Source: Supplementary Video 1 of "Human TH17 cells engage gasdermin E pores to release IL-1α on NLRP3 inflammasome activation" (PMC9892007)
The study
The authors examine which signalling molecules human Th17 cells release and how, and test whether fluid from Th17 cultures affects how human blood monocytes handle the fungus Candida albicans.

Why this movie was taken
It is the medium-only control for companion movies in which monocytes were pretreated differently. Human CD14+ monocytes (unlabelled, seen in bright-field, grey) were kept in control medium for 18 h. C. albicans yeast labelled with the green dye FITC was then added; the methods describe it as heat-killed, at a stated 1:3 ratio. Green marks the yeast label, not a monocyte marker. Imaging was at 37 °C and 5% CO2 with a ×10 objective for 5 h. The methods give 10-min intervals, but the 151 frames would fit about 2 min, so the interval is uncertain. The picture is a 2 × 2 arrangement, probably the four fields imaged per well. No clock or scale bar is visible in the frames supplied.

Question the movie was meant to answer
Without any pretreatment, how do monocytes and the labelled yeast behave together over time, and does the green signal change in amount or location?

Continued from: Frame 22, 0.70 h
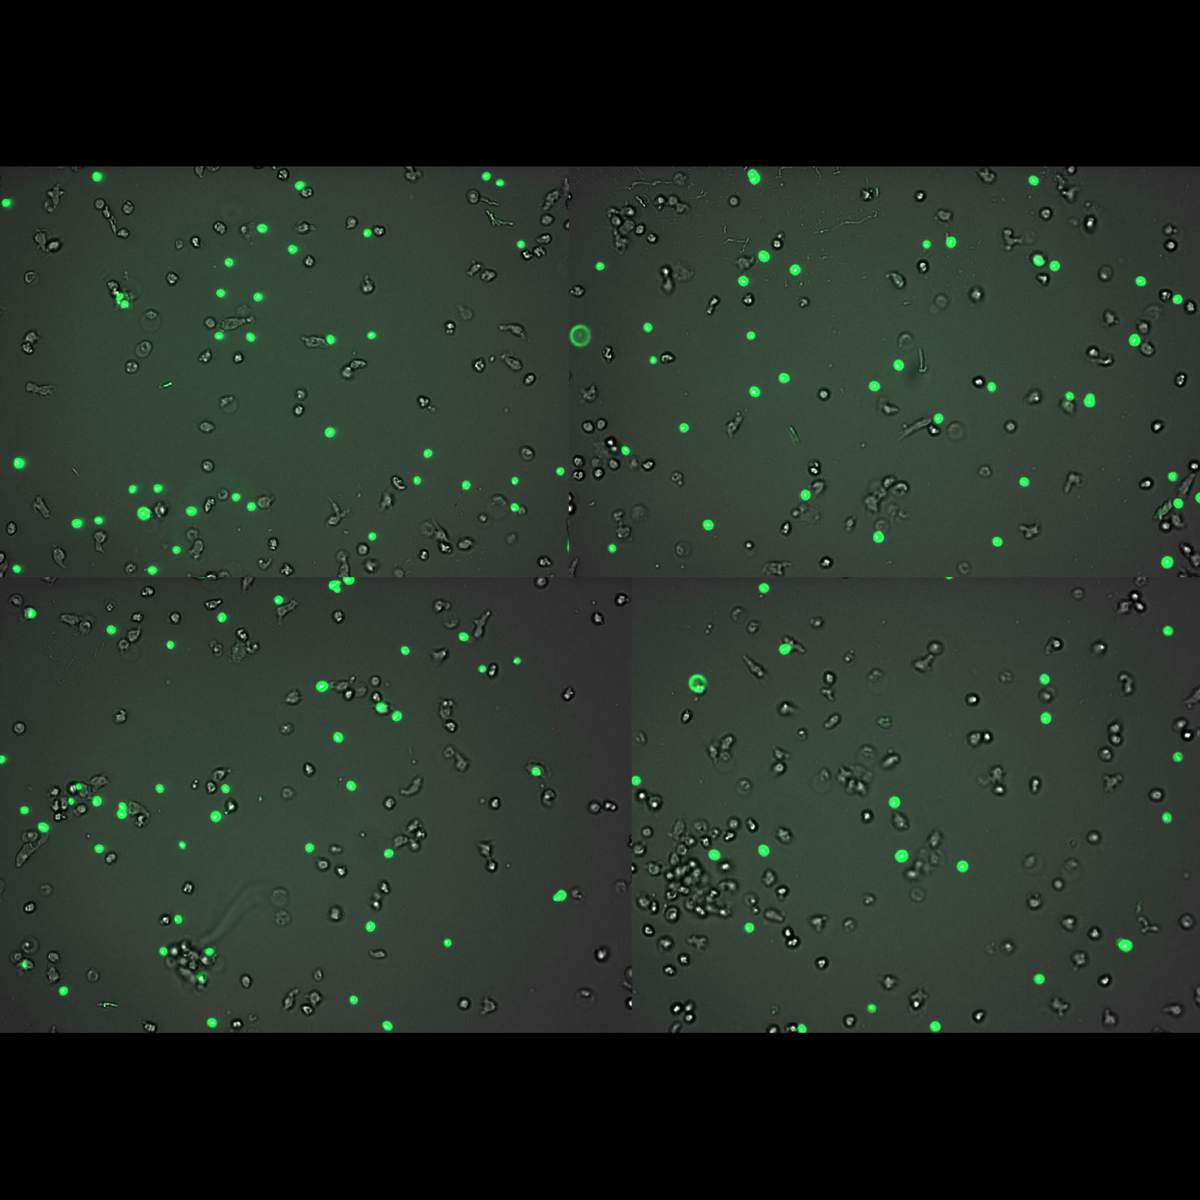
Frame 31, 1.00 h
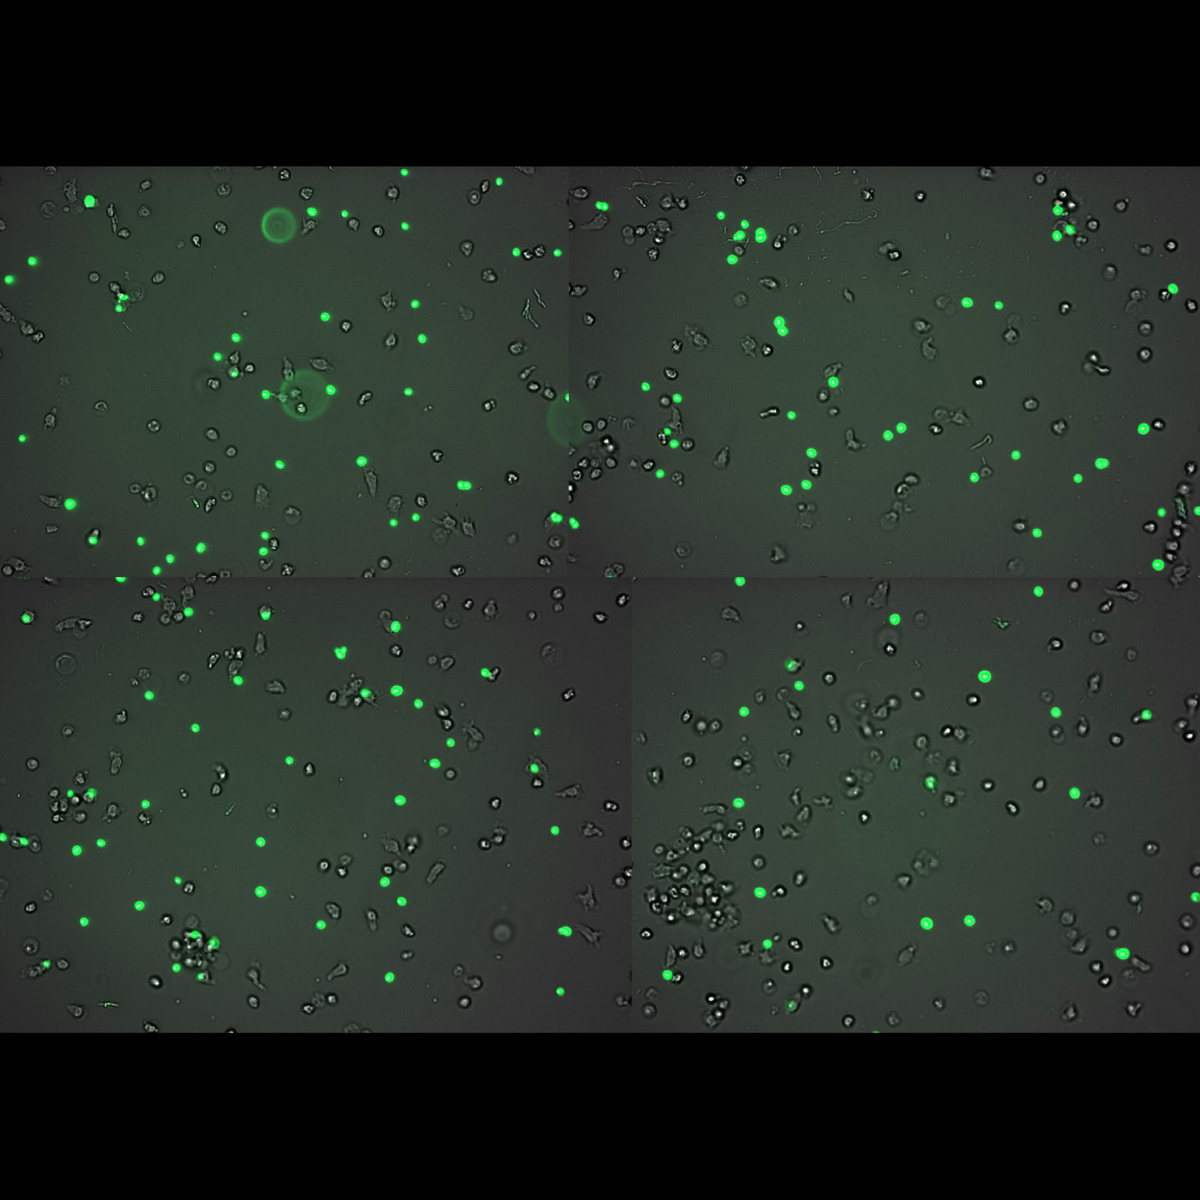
Several monocytes now hold yeast and carry them in plain medium, though most contacts still fail. At the small clump, a crawling monocyte picks up a bright yeast at about 0.77 h and keeps it as it rounds up and shifts, and a second cell at the clump's edge then carries another. The monocyte that spread around its yeast still has it through repeated reshaping. In the largest clump's field, a yeast beside a monocyte stays with cells while loose yeast drift on, and its FITC label becomes uneven against the cell. Receptor binding followed by actin-driven engulfment would fit, but the bright, whole yeast could equally be held on the surface, and unevenness can come from a monocyte overlapping or lifting the particle out of focus.

The other yeast that lined the small clump drift away, so lying against a group is not enough; contact with an actively spreading cell seems to matter more. The elongated cell group draws into a compact cluster, probably by cell–cell adhesion and contraction. Several yeast gather in another field with no monocyte among them, so grouping alone is not capture.

The largest clump loosens as more monocytes occupy its surroundings, showing that aggregation is reversible. Most yeast remain bright and free, and new faint discs suggest settling continues.

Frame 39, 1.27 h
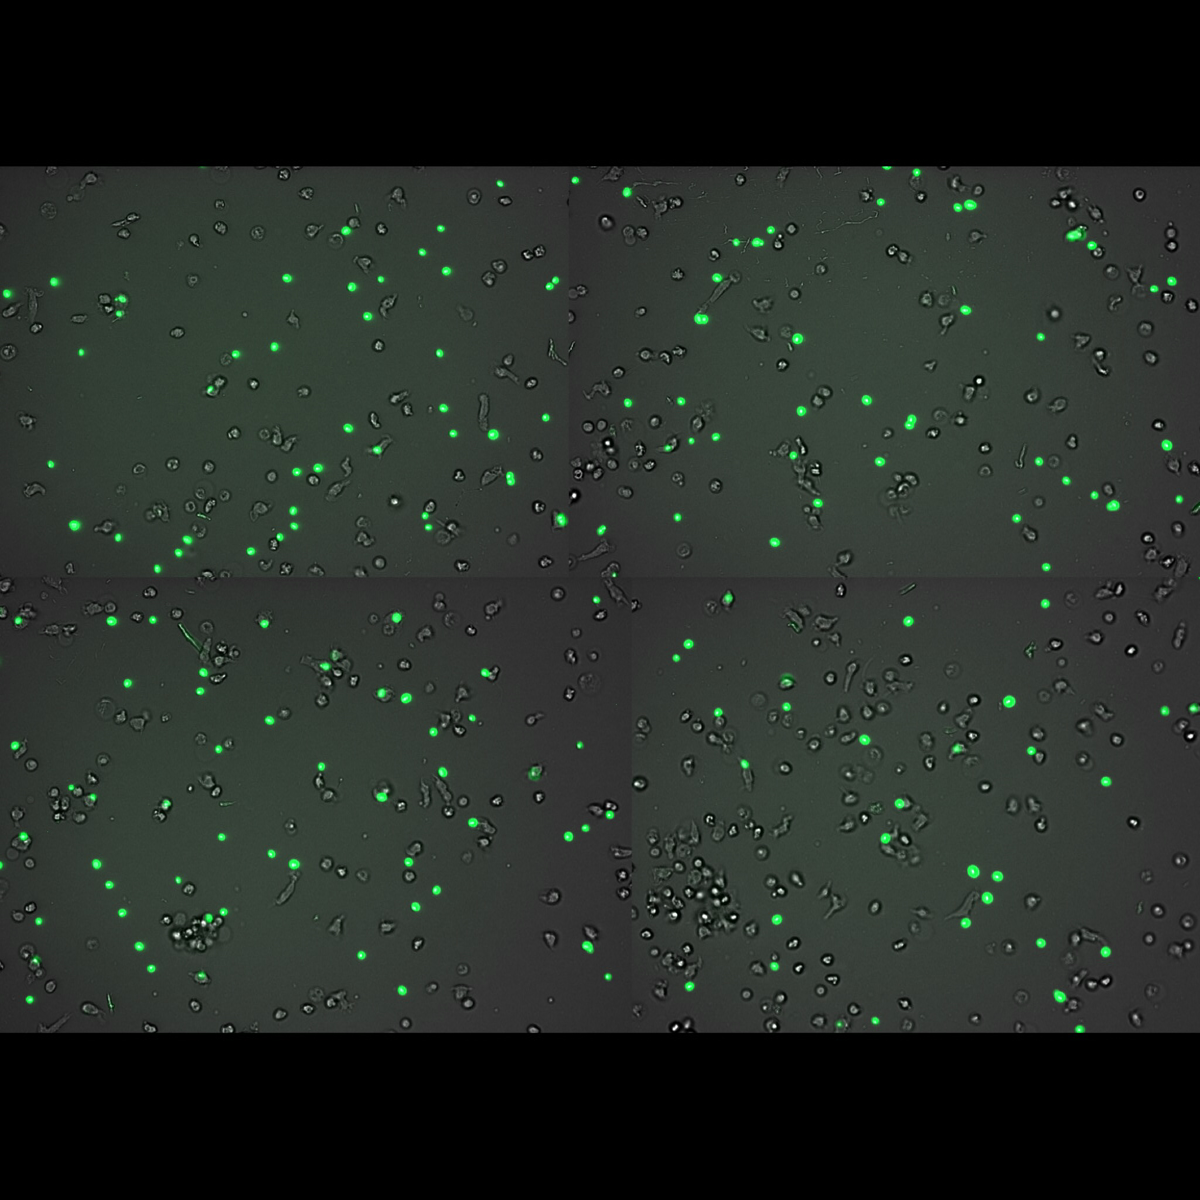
Firm capture in plain medium is now clear in at least two fields, and uptake looks more likely, though only a small share of the yeast is involved. The two monocytes at the small clump keep their bright yeast throughout, one turning and shifting while the yeast stays on it, and the spread monocyte near the field's edge rounds up with its yeast still attached. In the largest clump's field, two patchy FITC signals stay with their monocytes as those cells shift and reshape. One travels on its own course while loose yeast drift differently, so its monocyte is probably crawling with the label attached or inside. Persistence weakens my idea of chance overlap. Uneven, dimmer label suits a partly acid-quenched phagosome, but labelled debris stuck to the surface would look similar, and irregular labelled fragments do lie free nearby.

Several monocytes are now long and polarised, one reaching between yeast from the group I described as cell-free. That group has spread out, so it was loosely held.

Clumps keep exchanging members. The tight knot retains yeast mainly along one rim, with another just outside it, and the largest clump stays open with a nearly label-free core. Most FITC remains bright and outside monocytes, so overall capture is inefficient so far.

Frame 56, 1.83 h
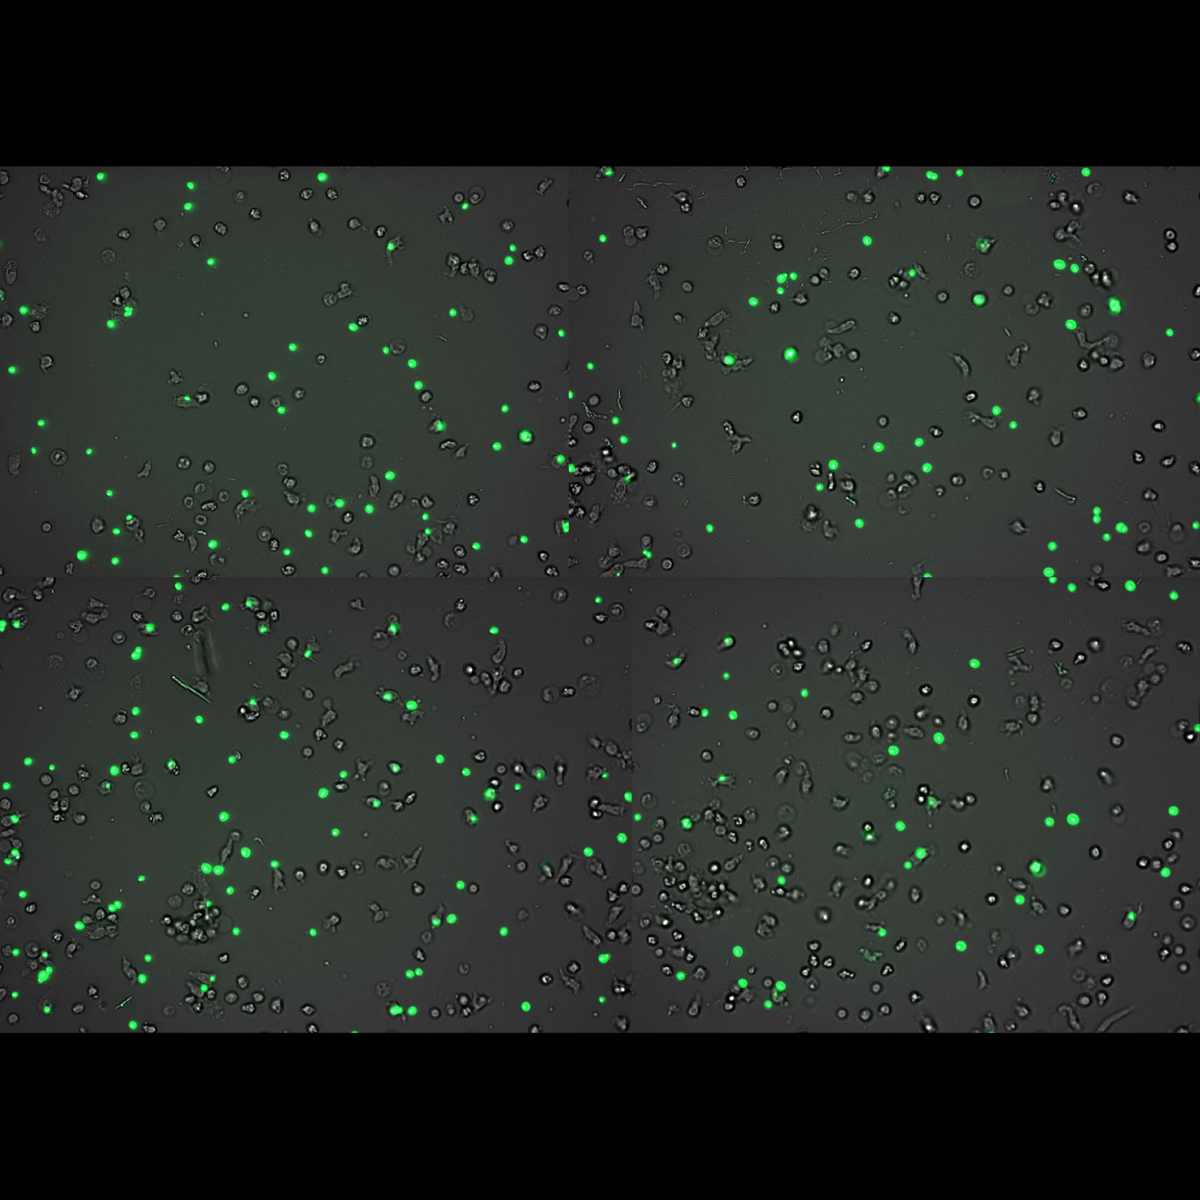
More yeast are being held by monocytes in plain medium, while most other contacts remain reversible. Settling keeps supplying targets: one large out-of-focus FITC ring is followed by a bright yeast close by, and yeast numbers rise most clearly in the field with the tight monocyte knot. There, one cell at the knot's rim keeps a yeast throughout as several others approach and leave, and a spread monocyte just below the knot crawls and elongates with its own label in place. So individual cells retain yeast by firm binding or uptake, while the knot's surface as a whole does not.

A first sign of processing appears: a flattened monocyte in the upper part of the same field has kept a yeast since early on, and that label now loses about 40% of its brightness while free yeast lose less than 10%. Acid quenching inside a phagosome would fit. A few more monocytes, now in several fields, carry small, dim or uneven FITC patches, though adherent labelled debris remains possible for these.

The largest monocyte clump disperses further, and neighbouring areas become more populated, probably through crawling and loosened adhesion with some drift.

A thin, weakly labelled filament pivots without lengthening. It could be a hyphal fragment or a fibre, but it gives no sign of fungal growth, consistent with heat-killing.

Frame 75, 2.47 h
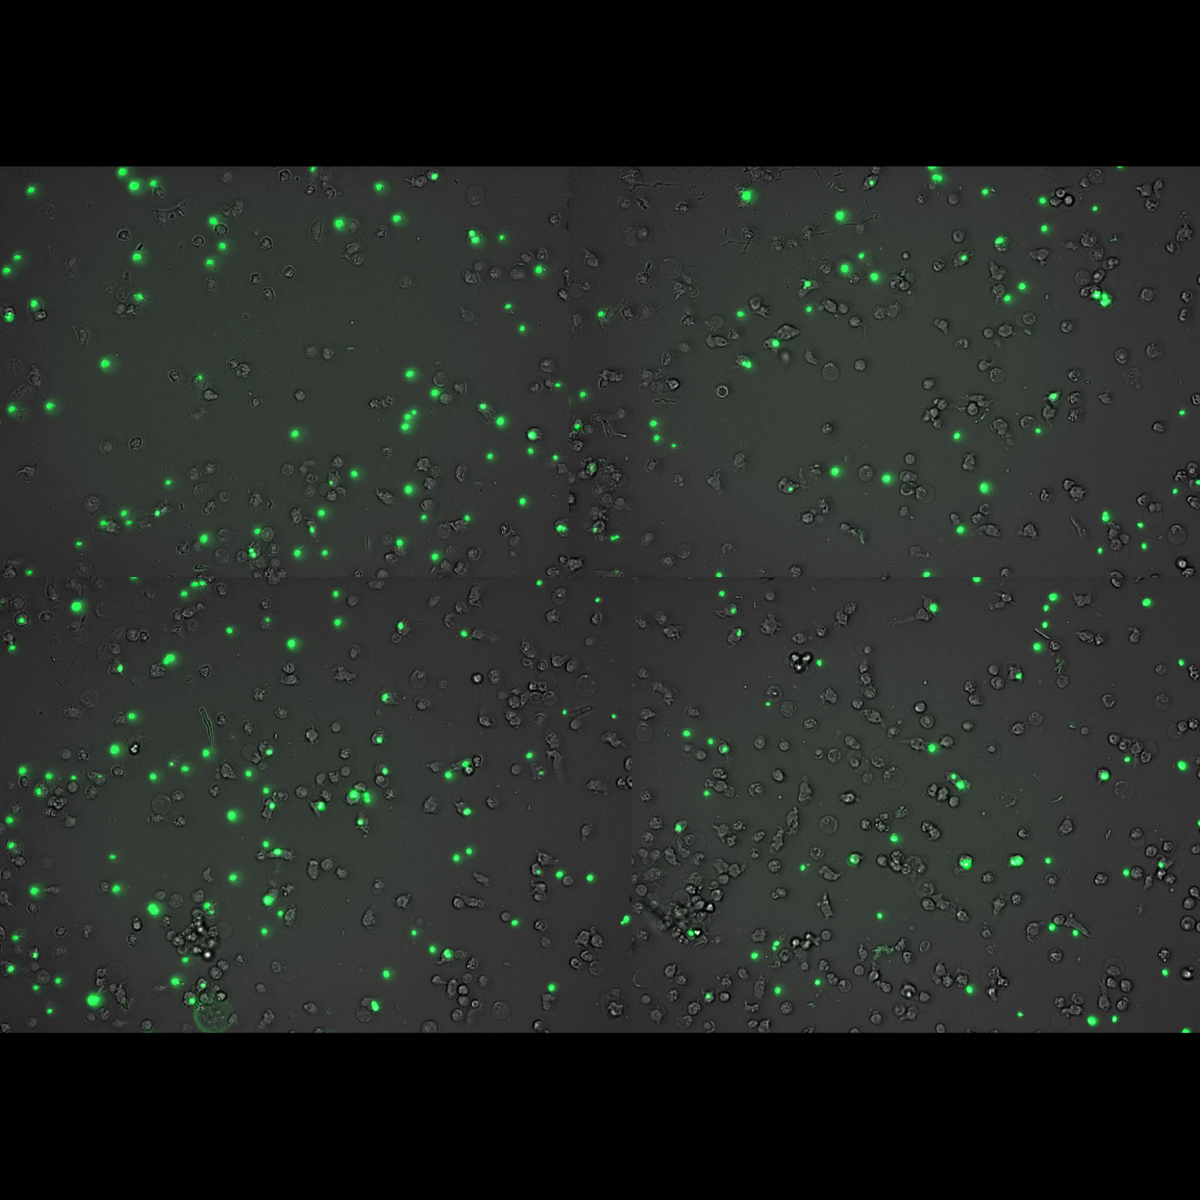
Monocytes in plain medium now appear to process some of the yeast they hold. The cell that spread around a bright yeast near 0.5 h still has it, and between about 2.1 and 2.4 h that label drops to a small dim spot, losing about three-quarters of its brightness over the interval, while free yeast close by stay bright and typically fade by less than 10%. The monocyte stays spread and the remnant stays with it, so detachment or general bleaching explains this poorly. Acid quenching of FITC in a maturing phagosome is the best reading; digestion or release of dye is possible.

Monocytes also gather on the large FITC-labelled mass: several crowd around it, another labelled group joins, and the assembly stays together while loose yeast move past. Receptor tethering and cell–cell adhesion fit, but the mass remains bright and largely outside cells.

The largest monocyte clump draws together again, so the dispersal I described was temporary; crawling, adhesion and actomyosin contraction probably drive this cycling. One yeast now sits with it, but its core is otherwise nearly label-free. In the field with the tight knot, several yeast gather among a separate loose group of monocytes, by drift, binding or both.

The filament keeps pivoting without growing. The softer halos at the end reflect focus, not dye release.

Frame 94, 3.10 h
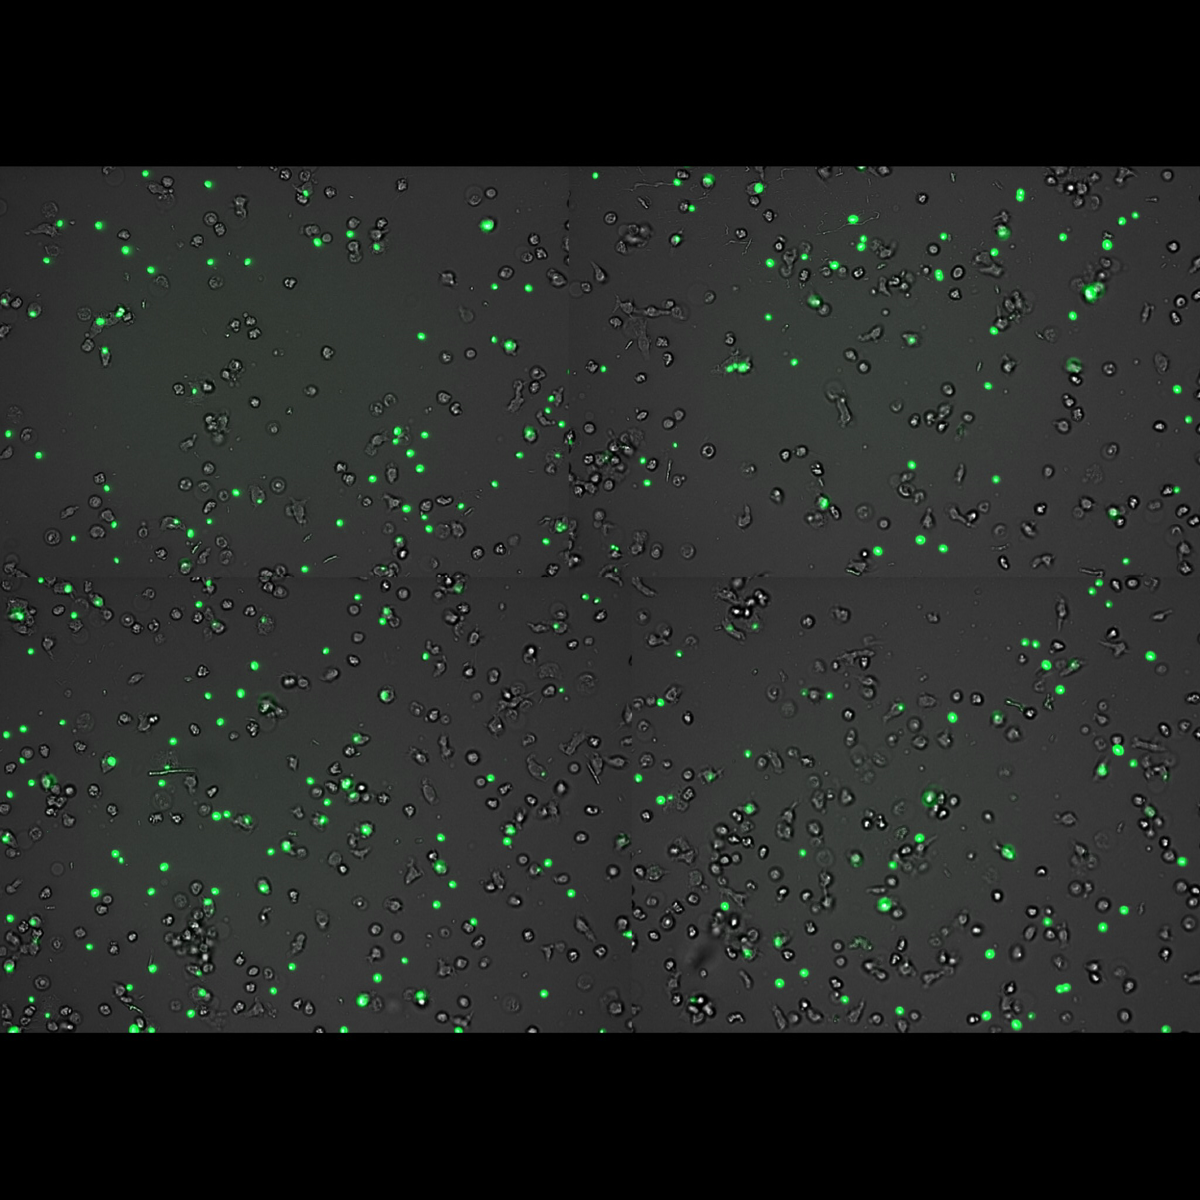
Monocytes in plain medium are holding more yeast label, so uptake or firm binding is becoming more common after a slow start. Monocytes with FITC patches lying over or tightly against them increase in all four fields, and the rise continues after the early refocusing, so sharper focus alone does not explain it. Some of the dimness is general, because free yeast also fade by roughly a tenth here, probably through bleaching or dye loss. Dim labels nonetheless have cells against them far more often than chance predicts, and bright ones do not.

One newly taken yeast shows a faster loss: soon after it comes to lie on a spreading monocyte, its label falls by more than half within about 12 min. Actin-driven engulfment followed by acid quenching would fit. In the field with the tight knot, several small groups contain smeared, dimmer label among their cells, where flattened surface binding, overlap or clinging debris would look similar.

The large labelled mass still has monocytes against it, which strengthens the case for tethering. Many single yeast remain bright and free, so capture is partial.

The tight knot still has yeast mainly near its edge, while the largest clump loosens again. The filament now also tilts through the focal plane, appearing shorter and then long again, so it is a loose rigid fragment or fibre, not a growing hypha.

